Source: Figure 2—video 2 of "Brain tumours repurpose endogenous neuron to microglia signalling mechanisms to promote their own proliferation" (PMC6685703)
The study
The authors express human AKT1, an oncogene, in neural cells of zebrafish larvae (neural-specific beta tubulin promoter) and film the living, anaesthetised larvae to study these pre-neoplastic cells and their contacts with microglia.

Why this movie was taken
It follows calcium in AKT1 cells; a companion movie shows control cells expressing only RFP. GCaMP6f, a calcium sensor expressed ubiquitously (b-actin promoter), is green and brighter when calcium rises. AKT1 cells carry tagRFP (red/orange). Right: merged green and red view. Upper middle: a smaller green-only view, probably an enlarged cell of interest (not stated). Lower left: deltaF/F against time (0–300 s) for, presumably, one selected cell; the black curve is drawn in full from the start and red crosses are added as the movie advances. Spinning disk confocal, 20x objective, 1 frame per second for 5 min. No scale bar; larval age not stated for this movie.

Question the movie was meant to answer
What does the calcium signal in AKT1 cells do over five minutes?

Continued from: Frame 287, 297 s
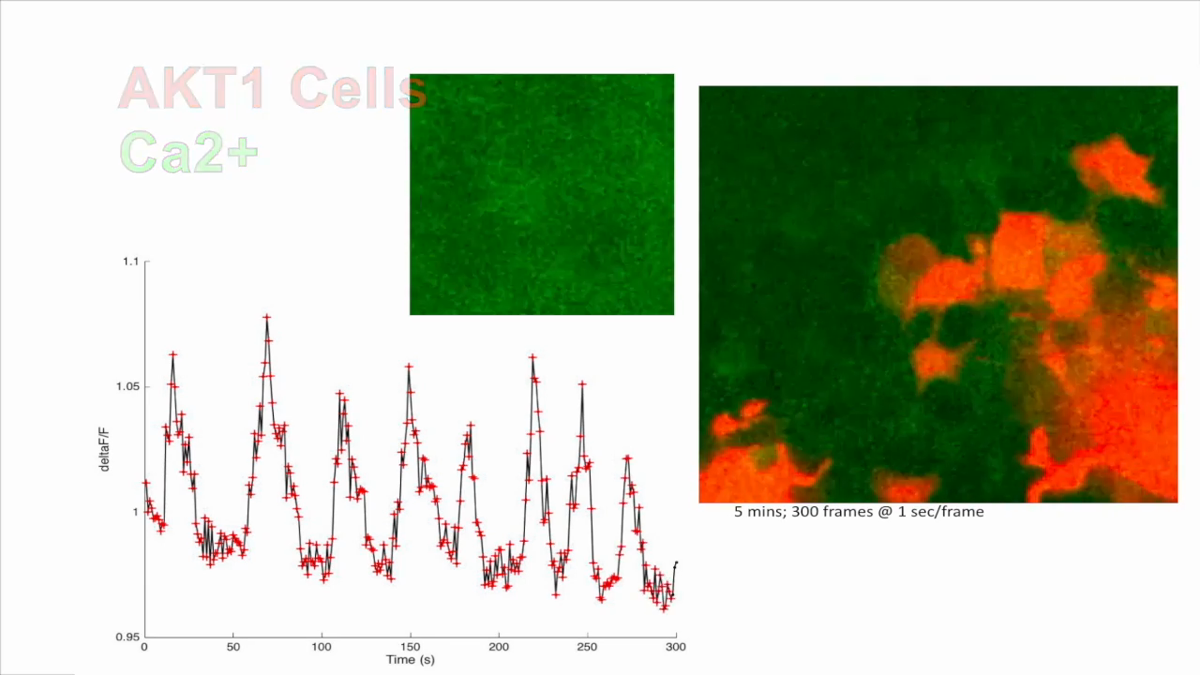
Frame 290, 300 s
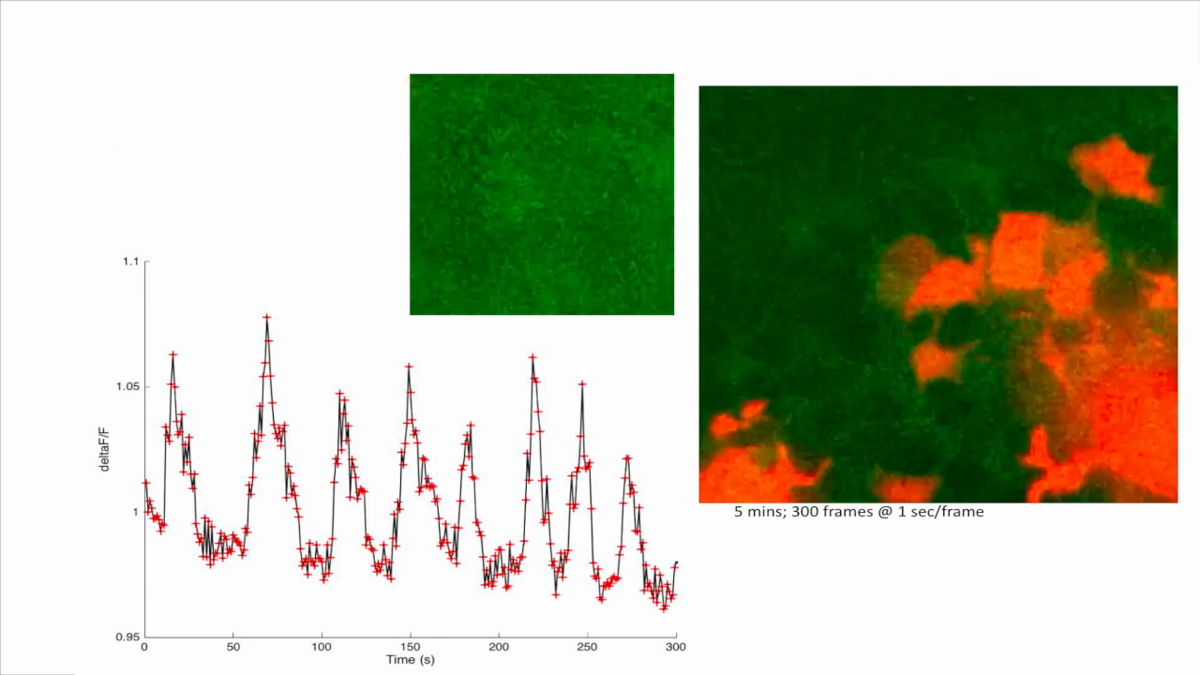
The measured cell ends the recording at or near rest, and a ninth calcium rise is still unproven. On the trace, the last crosses step up from about 0.965 to 0.98. A rise starting now would come about 30 s after the eighth began, close to recent intervals, but earlier rests include single upticks of similar size. The angular cell in the enlarged view stays a faint patch without clear brightening, so either the pumps still hold calcium low or entry has only just begun to outpace them.

The GCaMP6f patch among the tagRFP-positive cells below the two small separate ones persists unchanged. It neither rises nor falls over these seconds, so it adds no support for a second active cell.

The tagRFP-positive cells keep their shapes and positions to the end, so the eight rises are unlikely to come from drift. Whether AKT1 causes them remains for the control movie to test.

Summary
AKT1-expressing neural cells and their neighbours keep resting calcium low by pumping it out of the cytosol. It rises when membrane channels open or internal stores release calcium, and falls once pumps outpace that supply. On the plot's clock, one measured cell, probably AKT1-positive, went through eight calcium rises, peaking near 16, 69, 110, 149, 184, 219, 247 and 273 s. Each lasted about 15–30 s, and GCaMP6f climbed roughly 5–10% above the preceding rest.

Many rises had a sharp peak, a lower shoulder and a later fall, probably a strong phase of entry or release followed by a weaker one. Rests ranged from about 7 to 25 s, and the resting signal sank about 2% after the first rest, probably through bleaching. An angular cell at the cluster edge brightened with every rise and has the same shape as the enlarged cell, so the two views show one cell; its tagRFP-positive neighbours showed no matching cycle of their own. The recording ended at or near rest, with a ninth rise unproven.

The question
The movie answers this partly. In one probable AKT1 cell, calcium does not stay steady; it rises and falls eight times in five minutes, irregularly and mostly locally. The 26 s frame shows the return to rest after the first rise, 143 s shows the cell bright as the fourth rise nears its peak, 230 s shows it dim again after the sixth, and 300 s shows the complete trace. Cells hold their positions throughout, which rules out sideways drift as the cause.

In the companion control movie, the trace stays near 1.0 for five minutes, with one brief rise of about 4–5% near 145 s and no repeated cycles. That contrast fits an effect of AKT1, but it compares one trace with one trace. Most other AKT1 cells here show no clear cycling either, so the population's behaviour is not established. Most of the active body carries faint tagRFP at rest, though overlap with an unlabelled cell remains possible.

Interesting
The rises quicken: intervals between peaks shorten from about 53 to 26 s. The cell may be growing more excitable, or its input or the imaging light may be changing. Migrating glioblastoma cells show calcium oscillations with periods of several tens of seconds (PMC6213908), a similar pace, but whether the mechanism is shared is a guess. Longer recordings at different light doses, with control cells, would test the trend.

Several falls pause at a shoulder, although the seventh rise shows that this cell can clear calcium within seconds. Lingering entry or release is therefore likely, its source unknown. Faster imaging with voltage recording, while blocking membrane channels or store release separately, could identify it.

The active cell has faint tagRFP, whereas strongly labelled neighbours do not cycle with it. A rounded neighbour with similarly faint tagRFP touches it and barely changes, about an eighth as much, mostly along its rim, where a thin process of the active cell or its stray light could lie. Low AKT1 level alone therefore does not explain the activity; cell type or maturity might, and bright tagRFP might hide small GCaMP6f changes elsewhere. I hold this loosely, from one cell. Single-channel traces from many cells, optical sections and AKT1 staining would separate these possibilities.

